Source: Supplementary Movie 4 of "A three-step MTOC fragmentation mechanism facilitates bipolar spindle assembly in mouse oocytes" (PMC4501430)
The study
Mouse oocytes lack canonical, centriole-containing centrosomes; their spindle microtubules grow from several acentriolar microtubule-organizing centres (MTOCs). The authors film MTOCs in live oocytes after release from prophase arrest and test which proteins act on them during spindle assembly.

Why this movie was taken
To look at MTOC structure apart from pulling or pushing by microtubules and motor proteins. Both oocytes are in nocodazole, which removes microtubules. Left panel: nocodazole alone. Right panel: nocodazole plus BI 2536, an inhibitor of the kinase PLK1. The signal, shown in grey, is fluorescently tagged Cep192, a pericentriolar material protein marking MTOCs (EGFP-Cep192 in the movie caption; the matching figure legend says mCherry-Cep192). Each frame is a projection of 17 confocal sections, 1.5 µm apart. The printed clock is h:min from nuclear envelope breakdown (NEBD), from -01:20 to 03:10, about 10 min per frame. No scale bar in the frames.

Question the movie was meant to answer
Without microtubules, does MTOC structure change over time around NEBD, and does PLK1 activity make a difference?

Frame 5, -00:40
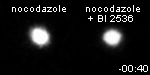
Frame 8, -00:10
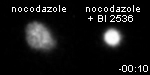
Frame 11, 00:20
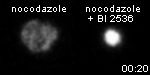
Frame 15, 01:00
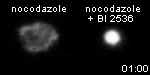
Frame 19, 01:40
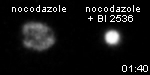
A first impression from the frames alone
The loosened Cep192 mass hollows into a rim-bright body, starting just after NEBD. Seen: at -00:10 and 00:00 the mass is mottled nearly throughout. A stronger rim appears at 00:10, and by 00:30-00:40 Cep192 lies mostly at the edge around a dim interior; 01:30 is close to a closed ring. Inference: uniform swelling of a packed body would not by itself make its middle the dimmest part, so decondensation may turn the MTOC into a shell, cup or edge-thickened sheet. Possible causes are a Cep192-poor core, draping over chromosomes released at NEBD, or more Cep192 binding at the surface. The background describes nothing like this architecture.

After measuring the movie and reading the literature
Loosened oocyte microtubule organizers can show bright rims
In two of the five mouse oocytes measured, the compact body that seeds spindle fibres became brighter at its edge than in its middle as it loosened, which could mean a shell, cup, folded sheet or thick-edged disc; its true three-dimensional shape was not tested.

What is missing comes first: no single z-slices, side views, interior marker or chromosome channel exist for this movie, so the three-dimensional shape and the cause of the pattern are untested.

The mouse oocyte builds its spindle from acentriolar MTOCs, and the source paper shows that PLK1 makes them loosen around nuclear envelope breakdown even without microtubules. The question is how the loosened material is distributed.

The first reader's observation holds in this oocyte. At -00:10 and 00:00 the Cep192 mass is brightest in its centre. At 00:10 and 00:20 the brightest zone has moved outward but exceeds the core by only 7-8%. From 00:30 to 01:30 the rim exceeds the core 1.23-1.50 fold in seven successive frames, none saturated. Simulated solid bodies with random texture do this in at most 8% of single frames, though strongly textured ones occasionally reach 1.37. The core still carries roughly 65-80% of the rim signal. Later the body opens into a C and the ratio falls to 1.02-1.10 in frames 24-27.

Across movies the count is 2 of 5 oocytes. An oocyte expressing BicD2-CT shows the same rim at -20, -10 and 0 min (1.14, 1.24, 1.30), without nocodazole and with the envelope still visible at -20. Movie 7, the third loosened and unclipped MTOC, does not repeat it: at most 1.10 in one frame. The two PLK1-inhibited oocytes show no rim, but clipping and small size make that weak. Dim-centred or ring-like MTOCs in Fig. 2a, Supplementary Fig. 9 and Supplementary Fig. 8 were judged by eye and not counted.

These cases change the interpretation. A link to NEBD itself is not established: early frames of Movie 4 are clipped, and the rim precedes envelope loss in Movie 3. Draping over chromosomes is unlikely there, but cannot be tested in Movie 4. The best reading is a wall, cup or folded sheet around a Cep192-poorer interior (about 55%); a thick-edged disc (25%) and chance texture (10%) remain. That PLK1 makes the wall is not shown; pericentrin in a BI 2536 oocyte is also mottled with brighter edges, which speaks against it.

The source paper prints the pattern in Fig. 4f but, in the passages read, describes only volume, density and C-Nap1 loss. The next closest opened paper reports multi-vesicular aggregates in mouse oocytes. New here is only the measured edge-bright distribution. Remembered reports of ring-shaped pericentrin at oocyte poles could not be opened, so novelty is provisional.

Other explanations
1. Flat disc or sheet with thick or curled edge, no cavity: about 25%. For: Movie 7's MTOC goes from oval to thin rod, as a disc edge-on would. Untested. 
2. Solid body with coarse texture, rim by chance: about 10%. For: extremes of 1.35-1.37 occur in strongly textured solids, frames are not independent, and Movie 7 lacks a rim. Against: 0-8% per simulated frame versus seven in a row plus a second oocyte. 
3. Draping over chromosomes or nucleolus: about 5%. Against, in other oocytes: Movie 3 rim at -20 min with the envelope still visible; Fig. 2a rings away from chromatin before NEBD. Not testable in Movie 4 itself, which has no chromosome channel. 
4. Display or projection artefact: about 5%. Against: no clipping in frames 8-28. 
New Cep192 binding at the surface is a possible cause within the wall reading, not separable here; the summed signal gives no support for large net recruitment.

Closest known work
Nearest: PMC4501430 (source, opened): reports the loosening and prints the rim-bright images. What is left as new is only the measurement and description of the edge-bright distribution. 
PMC6109097 (opened, passages): mouse oocyte MTOCs decondense, stretch and fragment; electron microscopy found linear MTOC structures and 'multi-vesicular PCM aggregates'. No edge-bright Cep192 body in what I read. 
PMC9307276 (opened, passages): acentriolar clusters in RPE1 cells can be cylinders about 11 x 1.5 µm; CEP192 not required; BI 2536 had no effect on their formation. 
PMC4319955 (opened, passages): PLK1 on oocyte MTOCs; no ring architecture in what I read. 
Recalled, not found or opened: O- and C-shaped pericentrin/gamma-tubulin rings at mouse oocyte spindle poles, which could make this a new case of a known kind.

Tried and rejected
Saturation as the cause: rejected for frames 8-28. Duplicate frames: none exact. Textured solid body: rarely reproduces the rim but not excluded. Chromosome draping: disfavoured by pre-NEBD examples in other oocytes. Nocodazole-only effect: rejected by Movie 3 BicD2-CT. Movie 7 as a repeat: failed, at most 1.10. BI 2536 panels as negative control: weak, clipped and small. Searches (18-20, 29-31, 35, 36): no description found; titles and abstracts of open papers only.

